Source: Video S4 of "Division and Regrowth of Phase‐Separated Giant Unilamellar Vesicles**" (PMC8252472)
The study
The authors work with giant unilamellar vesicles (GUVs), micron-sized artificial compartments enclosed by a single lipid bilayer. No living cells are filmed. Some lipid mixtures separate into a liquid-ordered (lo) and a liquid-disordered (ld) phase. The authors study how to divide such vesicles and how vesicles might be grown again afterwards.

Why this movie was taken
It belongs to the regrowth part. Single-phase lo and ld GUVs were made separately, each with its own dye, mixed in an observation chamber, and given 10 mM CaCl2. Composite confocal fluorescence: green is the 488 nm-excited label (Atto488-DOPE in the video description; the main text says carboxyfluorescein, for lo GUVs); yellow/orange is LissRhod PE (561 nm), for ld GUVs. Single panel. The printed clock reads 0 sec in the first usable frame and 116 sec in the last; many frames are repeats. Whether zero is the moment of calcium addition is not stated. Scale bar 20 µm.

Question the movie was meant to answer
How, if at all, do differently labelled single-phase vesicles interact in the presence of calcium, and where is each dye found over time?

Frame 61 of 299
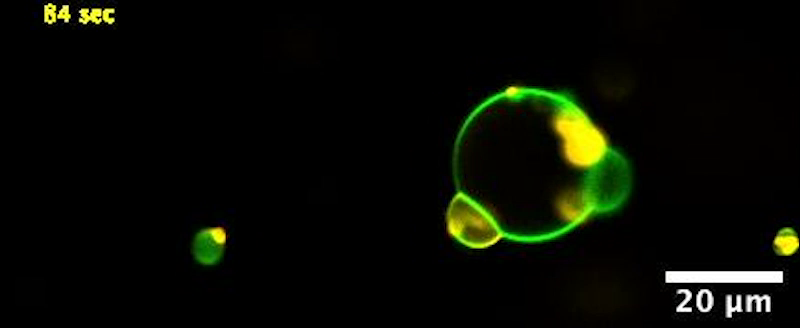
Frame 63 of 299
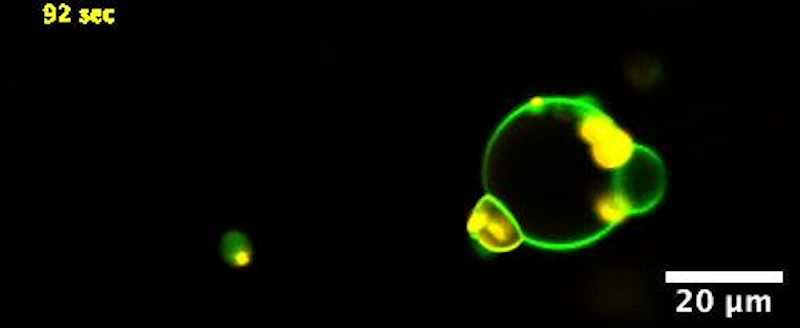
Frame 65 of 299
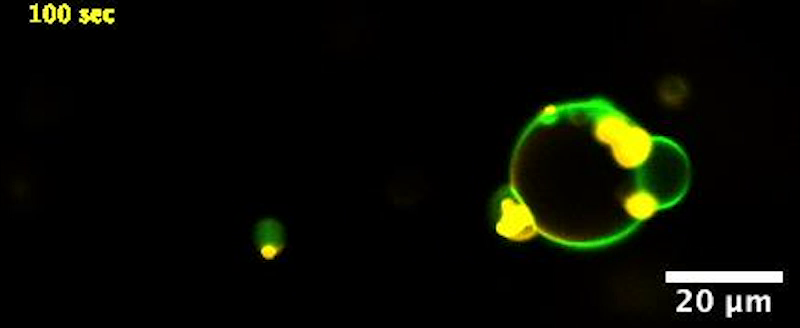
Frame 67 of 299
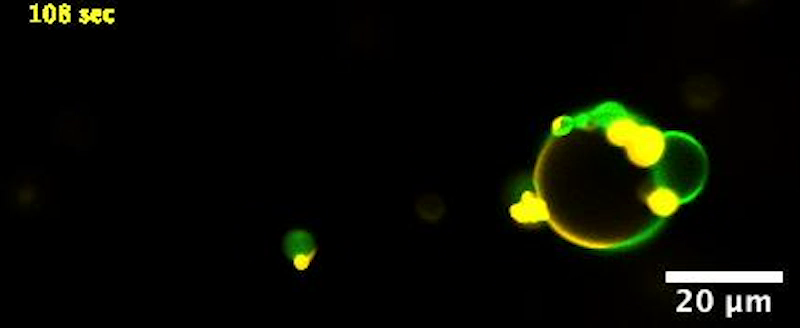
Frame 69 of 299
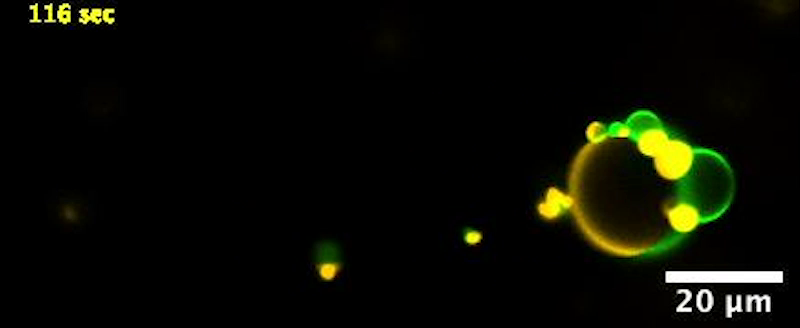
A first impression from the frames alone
Lipid seems to move in relay: partner becomes two-label first, then the large lo vesicle takes up LissRhod PE in one fast step. Seen: the lower partner is docked from at least 52 s with the large rim lo-labelled. Its outline carries both labels at 84-92 s. LissRhod PE tints the large rim at 96 s on one side, at 100 s on both sides, and reaches about 10 µm each way by 104 s. Established: once fluid bilayers are continuous, lipid spreads at a few µm²/s, so seconds are enough. Inference: merging, not docking or diffusion, is the slow step, and an intermediate lo vesicle that has mixed with ld membrane may fuse more readily than a pure ld vesicle. The alternative is that the section shifted at 80-84 s, so the two-label outline could be an older state coming into view.

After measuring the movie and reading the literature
Red patch on vesicle; its timing is unclear
In one calcium-treated cluster of artificial vesicles, a large green vesicle ends up with a red membrane patch beside a neighbour, but the imaged slice was drifting, so the film shows neither that the red lipid arrived in seconds nor that it was relayed through the neighbour.

The test that counts most went against the fast step. The section was moving off the equator of the large vesicle during the event, so I asked whether a patch that never changes could produce the same arcs. It can: a static cap fits the edges in frames 58-69 to 4.3° RMS. The drift estimate assumes a rigid sphere.

What is seen is this. One large green-labelled vesicle, with several bodies stuck to it, carries red on its rim by the end. Averaged over 84-108°, unmixed rhodamine is 27 falling to -14 over 64-92 s, -4 at 96 s, 53 at 100 s and 220 at 104 s. The red is first raised beside the lower partner and grades away from it. Green inside the lower patch falls from about 241 to 34-48. The lower edge then holds, while the left edge keeps advancing, so I cannot say that spreading stopped. This is 1 event, in 1 of 2 large green vesicles; the right-hand one, also beside yellow bodies, shows none.

The first half of the proposed relay is not established. The partner already has a yellow body with green wall and sides when first resolved. Its two-label outline appears in one 4 s step, together with a complete change of shape and a refocus of other bodies. A new section, a roll of the cluster and true mixing cannot be told apart.

Tests the relay needs: 3D timing of partner mixing and of acceptor uptake, and fusion lags for pure-ld against pre-mixed donors. Neither can be run on this movie, and the three other movies show division without calcium.

A merged red patch is well supported (about 85%), but its time of formation is nearly a draw: about 45% in view, about 40% already there. For the first: the grading and the lower edge, which drift alone would move from 88 to 66°. For the second: the static fit, and red haze inside the vesicle before the lower rim turns. Fusion versus hemifusion, a phase domain, and FRET or defocus as causes of green loss are untested.

The paper presents the movie as calcium-mediated fusion, with the same end state in Figure S14. Red dye entering a lo vesicle with exclusion of the lo dye is already filmed and quantified in PMC10257014. The methods leave the phase of the green vesicles here uncertain.

Verdict: a known kind of merged patch; fast uptake possible, relay not shown.

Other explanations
1) Drift into a pre-existing patch (about 40%). For: 4.3° RMS static fit; estimated 3.8 to 6.2 µm off the equator during 96-104 s; bottom interior raw red 1.4, 7.4, 12.0, 15.8 at 64, 92, 96, 100 s. Against: it predicts a moving lower edge; the grading at 100 s is unexplained except by blur; interior green rises too (8.3 to 11.2).
2) Relay: partner mixes first, then fuses more readily (about 4%). For: two-label outline at 84-92 s comes before the rim signal. Against: single-frame change with refocus, and both labels on the partner when first resolved.
3) Free dye diffusion through continuous membrane, without a domain (about 10%). For: several µm in 4-8 s is plausible, and the left edge keeps advancing. Against: the lower edge stops. Drift and nearby bodies prevent a clean test, so it is not excluded.
4) Bleed-through or saturation: rejected.

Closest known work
Nearest: PMC10257014 (opened), nanoparticle-driven hemifusion and fusion of ld DOPC and lo DPPC:Chol GUVs. Rh-DOPE emerges in a region of the lo vesicle, the lo dye falls and is then excluded; transfer always ld to lo. Same: red patch with loss of the other dye. Differs: silica particles, 32 recorded events, no cluster or chain. PMC13507246 (opened): calcium on trapped GUVs, lipid mixing often without full fusion; not lo plus ld. PMC4853434 (opened): phase-boundary line tension favours HIV peptide fusion. PMC8252472 (source, opened). Left as new: only the relay idea, which is untested here.

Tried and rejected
My own earlier claim that the patch stops spreading: narrowed to its lower edge, since the left edge advances. My earlier preference for uptake in view over drift: weakened by the static-patch fit. Bleed-through and saturation: rejected. Dim green on the left rim as a result of fusion: rejected, dim since 40 s. Real shrinkage of the large vesicle: less likely than drift, not excluded. Slow-motion frames as new data: rejected. Other movies: no calcium.

